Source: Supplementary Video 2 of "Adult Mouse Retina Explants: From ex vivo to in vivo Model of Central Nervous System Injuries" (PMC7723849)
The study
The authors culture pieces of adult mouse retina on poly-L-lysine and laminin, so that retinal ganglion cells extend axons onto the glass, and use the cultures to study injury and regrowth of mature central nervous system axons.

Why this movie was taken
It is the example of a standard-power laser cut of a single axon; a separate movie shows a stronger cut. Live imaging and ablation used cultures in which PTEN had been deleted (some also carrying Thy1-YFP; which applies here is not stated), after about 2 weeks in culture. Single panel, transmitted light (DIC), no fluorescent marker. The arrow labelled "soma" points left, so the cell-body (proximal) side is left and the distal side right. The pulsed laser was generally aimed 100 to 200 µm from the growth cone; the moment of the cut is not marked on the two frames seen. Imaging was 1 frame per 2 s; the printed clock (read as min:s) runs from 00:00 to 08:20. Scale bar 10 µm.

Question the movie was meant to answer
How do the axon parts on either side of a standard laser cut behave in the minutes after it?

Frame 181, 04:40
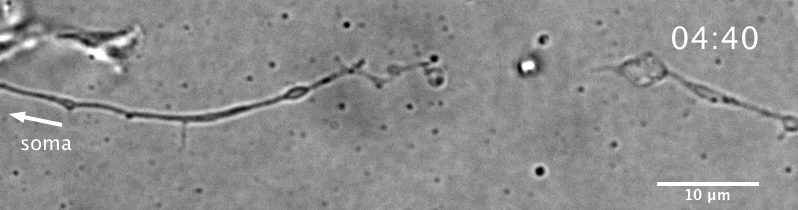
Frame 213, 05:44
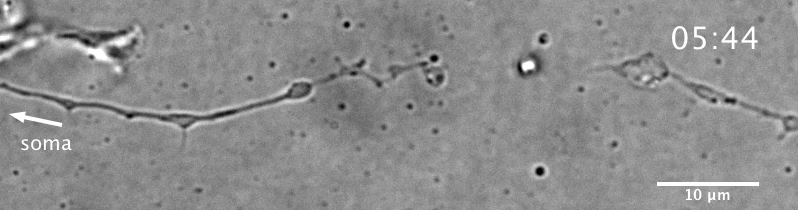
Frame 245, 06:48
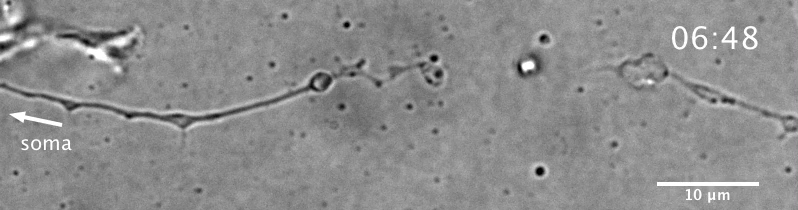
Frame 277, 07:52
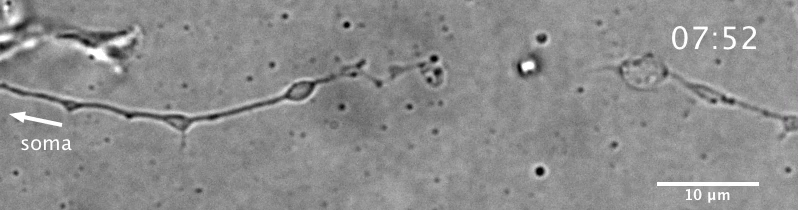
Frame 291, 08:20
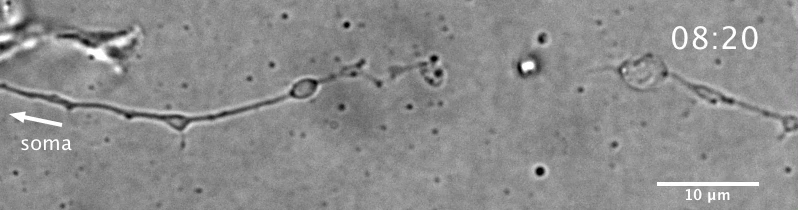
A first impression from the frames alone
The proximal bulb moves back and forth in two roughly regular swings, and its shape changes with position. The bulb is near its most somaward position at about frames 176-181, farthest toward the cut near frame 198, back by frame 212, farthest again at frame 245, back near frame 276, and forward again by frame 283. Excursions are about 1.5-2 µm and half-swings last about 30-60 s, while the beads beyond it stay still. It tends to be a long spindle when somaward (frames 212, 269) and is most spherical at its farthest point (frame 245). The notes report the separate moves but not the repeat. An oscillator in a fresh stump could be alternating actomyosin contraction, calcium-driven contraction, or pressure exchange with the expanded branch point behind it. Two swings do not establish periodicity, and slow random shifting remains possible.

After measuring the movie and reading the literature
Bulb on a cut axon wanders without rhythm
In one cut nerve fibre the new swelling near the cut end moves irregularly back and forth by up to about three micrometres and is longer when nearer the cell body, but no regular rhythm can be shown, and one swelling in the same fibre made a bigger round trip before the cut.

First, what is missing or went against the reading. Only one bulb in one movie can be tested: none of the three other cut movies opened shows a bulb whose position can be followed. Cause is untested, since there is no calcium, actin or myosin signal. And in intact axon, most swellings hardly moved: only 1 of 4 in this movie travelled far, while the spindle in the segment where the bulb later formed moved 0.75 µm, and the intact swelling in Video 1 moved 0.65 µm.

What is seen is that the bulb near the cut end moves back and forth. Its centre covers 29.5 to about 32.3 µm along the shaft while fixed features move 0.14 µm or less. There are five reversals each way, more than the two swings read from stills, at unequal intervals of 22 to 78 s. The strongest periodic component is no greater than a random-walk-like process gives (p = 0.71), though 232 s is too short to exclude a rhythm.

Shape does follow position. After removing slow trends, the bulb is longer when nearer the soma, r about -0.5 from frame 198 and -0.7 from 240 against a shifted null; across the full series the link is weaker and not always significant. The bulb's projected area nearly triples, partly in steps. Its area does not trade against the branch-point expansion once trends are removed (r = -0.02 to 0.11). A weak inverse relation between position and branch-point area after frame 240 depends on the smoothing used.

One observation argues against an oscillator made by the cut. Before injury, a swelling farther along this axon ran about 6 µm toward the soma, paused, and ran about 5 µm back, at up to about 25 µm/min. Large round trips are therefore possible without a cut. Whether the bulb moves by the same process is an inference; that injury raised motion in its own segment remains open.

The source paper reports retraction and a bulb, and Figure 4A shows what appears to be this axon to 60 min, but not this motion. The nearest paper opened describes travelling pearls in uninjured zebrafish axons. What remains new is a single irregularly reversing retraction bulb in a cut adult mouse retinal axon. The older study of dystrophic growth cones could not be read, so priority is uncertain. I rate this a modest new case of a known kind.

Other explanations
(1) Injury-induced but non-periodic movement (contraction of the shaft, pull of the remaining strand, merging packets): about 30%. For: same-segment spindle moved only 0.75 µm before the cut; abrupt somaward steps at 210-212 and 237-239 overlap area gains; a dark packet on the strand side is absorbed by about frame 190, which can itself shift the centre. Against: large round trip without injury in 1 of 4 swellings. Needed: more cuts, myosin inhibitor; cannot be run.
(2) True oscillator in the stump: about 7%. Against: unequal intervals, AR(1) p = 0.71. The record is too short to exclude it; needs 20-30 min and calcium imaging.
(3) Pressure exchange with the branch point: about 7%. Against: detrended areas uncorrelated, r = -0.02 to 0.11. For: weak inverse position relation after frame 240, r up to -0.31, not stable across smoothing.
(4) Drift or segmentation artefact: about 1% for position.

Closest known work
PMC12114523 (opened by passages) is the nearest: in uninjured zebrafish touch-sensory axons it describes 'a traveling pearl, instances of bubble-like regions moving along an axon' and inflation and deflation over minutes. Same: swellings that move along an axon. Different: embryonic fish, 5-min sampling, no cut-end bulb, no reversal in the passages read. Left as new: repeated irregular reversals of a fresh bulb in a cut adult mouse retinal axon, with length tied to position, in 1 bulb.
PMC11706780 (abstract; opened by search words in a check, which returned only methods): pearl shape depends on membrane mechanics and myosin II; no moving bulb found.
PMC7347967 (opened by passages): review of the injured axon tip; no bulb oscillation in the passages read.
PMC7105375 (abstract only): actomyosin skeleton sets axon diameter.
Tom et al. 2004, PMC6729861: not available, so it may already describe moving end bulbs. Searches in checks gave no match.

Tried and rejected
Regular rhythm: not supported. Branch-point exchange: undetrended rho 0.76 dismissed as shared trend after detrending. My earlier claim that the uncut axon's swellings generally move was too wide: 1 of 4 did. Drift and frozen frames excluded. A check path mistraced, redone; a check control kymograph crashed, redone; detrended test that crashed in a check done in a check. Frame 245 measurements not used.

